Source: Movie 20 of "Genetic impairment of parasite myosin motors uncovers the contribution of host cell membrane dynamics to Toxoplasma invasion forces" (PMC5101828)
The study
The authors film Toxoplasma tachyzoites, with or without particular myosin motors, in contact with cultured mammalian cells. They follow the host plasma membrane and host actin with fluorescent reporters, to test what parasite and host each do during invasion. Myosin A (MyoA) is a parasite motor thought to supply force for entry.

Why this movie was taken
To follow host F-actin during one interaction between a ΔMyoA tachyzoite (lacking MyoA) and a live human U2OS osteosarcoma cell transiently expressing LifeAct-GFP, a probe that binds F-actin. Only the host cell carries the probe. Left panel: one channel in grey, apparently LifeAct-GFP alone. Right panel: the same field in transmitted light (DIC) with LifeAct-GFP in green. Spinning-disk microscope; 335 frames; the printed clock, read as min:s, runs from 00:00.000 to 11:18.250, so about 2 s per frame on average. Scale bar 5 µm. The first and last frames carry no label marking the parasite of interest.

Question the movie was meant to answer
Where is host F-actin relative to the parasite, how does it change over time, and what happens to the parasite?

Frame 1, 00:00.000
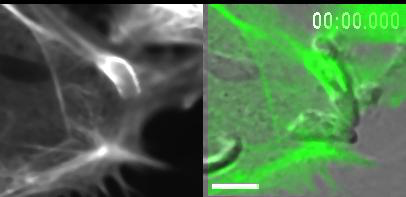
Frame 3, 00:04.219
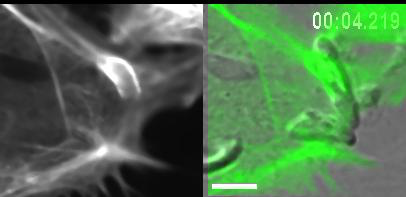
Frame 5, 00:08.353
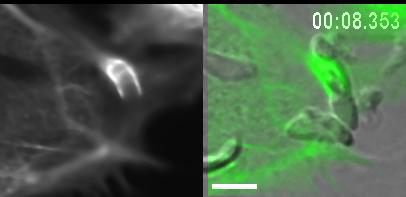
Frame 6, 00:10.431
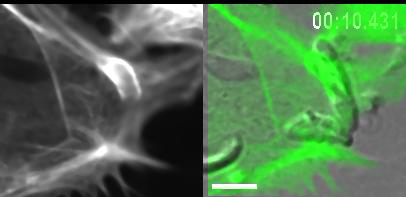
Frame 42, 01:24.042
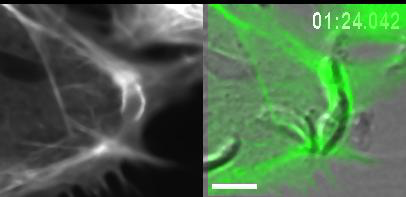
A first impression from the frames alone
The sleeve has two compartments, and the pocket appears to form a new closed end partway along while its deep part is abandoned. Seen: a cross-band divides the sleeve at 00:08. The notes treated this as a focal detail, but a division is also visible later in the ordinary plane. From about 00:57 to 01:36 the lumen has a greyer deep part and a darker part near the mouth, meeting at a rounded border. By 01:56 the mouth-side part is a complete loop with its own pointed closed end, and the deep part has become a fading haze. The total length of sleeve plus exposed body at the start also seems long for one tachyzoite. Inference: the parasite may have slipped outward early, with host actin closing behind its tip as the emptied deep pocket dispersed. That would put partial withdrawal several minutes before the release inferred at 06:50-08:03. Alternatively, the deep part belonged to the crescent-shaped neighbour, which later lies almost exactly where the first sleeve stood, so two parasites shared or overlapped one actin structure.

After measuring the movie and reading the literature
Actin pocket's closed end relocates outward
In one filmed event, the deep half of a host actin pocket around a Toxoplasma parasite fades and the pocket's closed end comes to lie about 2 µm further out within two minutes, but the movie cannot show whether the parasite slipped back or a second parasite lay over the deep half.

A Toxoplasma tachyzoite lacking MyoA lies with its front in a sleeve of host F-actin. The first reader saw the sleeve divided, a new closed end forming partway along and the deep part abandoned, and suggested early withdrawal or two parasites.

The deciding test cannot be run here: no parasite surface or membrane label exists, so the tip is never seen. The test that could be run came out against a simple withdrawal. Between frames 1 and 30 the parasite's hand-marked rear moves 1.5 µm outward along the sleeve axis but the deep cap's inner edge only 0.4; between 30 and 46 the edge moves 0.95 outward while the rear moves 0.6 the other way. Automatic tracking of the rear did not settle its position.

What is seen, in one event, is a change in host actin. The deep cap loses at least 44% of its signal while other actin loses 17-20%, the walls extend past the old mouth, and a closed end emerges at frames 43-53, 2.2 µm outward of the cap's first inner edge. The single-frame cross-band at 00:08 belongs to that cap edge. It is not the later border, which lies about 2.6 µm away and is the sleeve's original mouth, unmoved along the axis. The reader's own refuting condition, no consistent position, is met for linking the two.

Outward displacement of the still-held apex remains the leading account (about 45%), because rear to cap edge stays near one tachyzoite, 7.8 ± 0.5 µm. But that length drifts from 6.8 to 8.5 µm, and a rigid body would need about 37° of tilt at the start. A second parasite over the deep sleeve is close behind (about 30%): a crescent stands there later, the published DIC row shows two parasites by 02:00, and the final closed end forms near the old mouth. Its cost is a 58° starting tilt.

Movie 18 shows a pocket with a floor and a separate tunnel beyond, in 1 of 5 movies opened; the floor moves with the pocket. The loss of a deep part with a new closed end was seen in 0 of 5.

The nearest paper is the source itself. It prints this sequence in Fig. 7d and describes parasites pushed backward a few micrometres and actin-supported tunnels that retract; Figure S1 shows only drug assays. Withdrawal in aborted entry is also described in PMC4316648. What is left is the timing of a known behaviour in one event, with cause and parasite movement untested.

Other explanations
Two parasites in or over one actin structure, about 30%. For: a second crescent stands over the former deep sleeve from f44 and a rounded DIC end is present there from f1; the published DIC row shows two parasites by 02:00; the step is fixed at the old mouth and the final closed end forms within about 6 px of it, as expected if the lower parasite's tip was at the mouth all along. Against: the rear-to-step length grows 3 µm, needing about 58° tilt at f1 if the tip stayed there; the crescent later has no actin loop of its own. 
Focus, tilt or an overlying actin layer, about 15%. For: the band shows only in the refocused frame; the step is fixed while walls pass it. Against: cap fade and wall advance run over many frames without a focal jump like frame 5. 
Reader's version, a new septum partway along an already emptied pocket, about 10%. For: the closed-end ridge does emerge only at f43-53. Against: cap edge retreats first, and the step is the original mouth rather than a mid-sleeve site.

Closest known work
PMC5101828 (source, opened): nearest. Same event printed in Fig. 7d; rearward push, actin-supported tunnel, retraction. Left as new: only the timing and position of two lumen borders and of the closed end in this one event. PMC4316648 (opened by keyword): aborted entry with withdrawal and rearward junction capping, raised in Δtoxofilin parasites; differs in mutant, and the passages read describe no host actin pocket re-closing. PMC6893294 (not opened; abstract opening): parasite F-actin during invasion. PMC3669402 (not opened): siRNA screen of host actin regulators.

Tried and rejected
One division at a constant place: rejected, 2.6 µm apart. Bleaching as sole cause of deep loss: rejected, 44% vs 17-20%. Body too long at the start: rejected, though the outline near f30 is about 11 µm with two parasites overlapping. Joint slide of rear and cap edge: tested and not supported. Automatic rear tracking: tried, forward and backward runs disagree, so only hand marks (about ±5 px) are available. Drift: lower-left actin field up to about 4 px and DIC background about 1.5 px by f67, below the 20 px changes but comparable to some axial steps. Frame-20 ridge hit (85 levels) was the saturated cap. The first length script failed and was redone. The floor profile in Movie 18 shows a clear peak, a positive control for reading a septum from a centre-line profile.

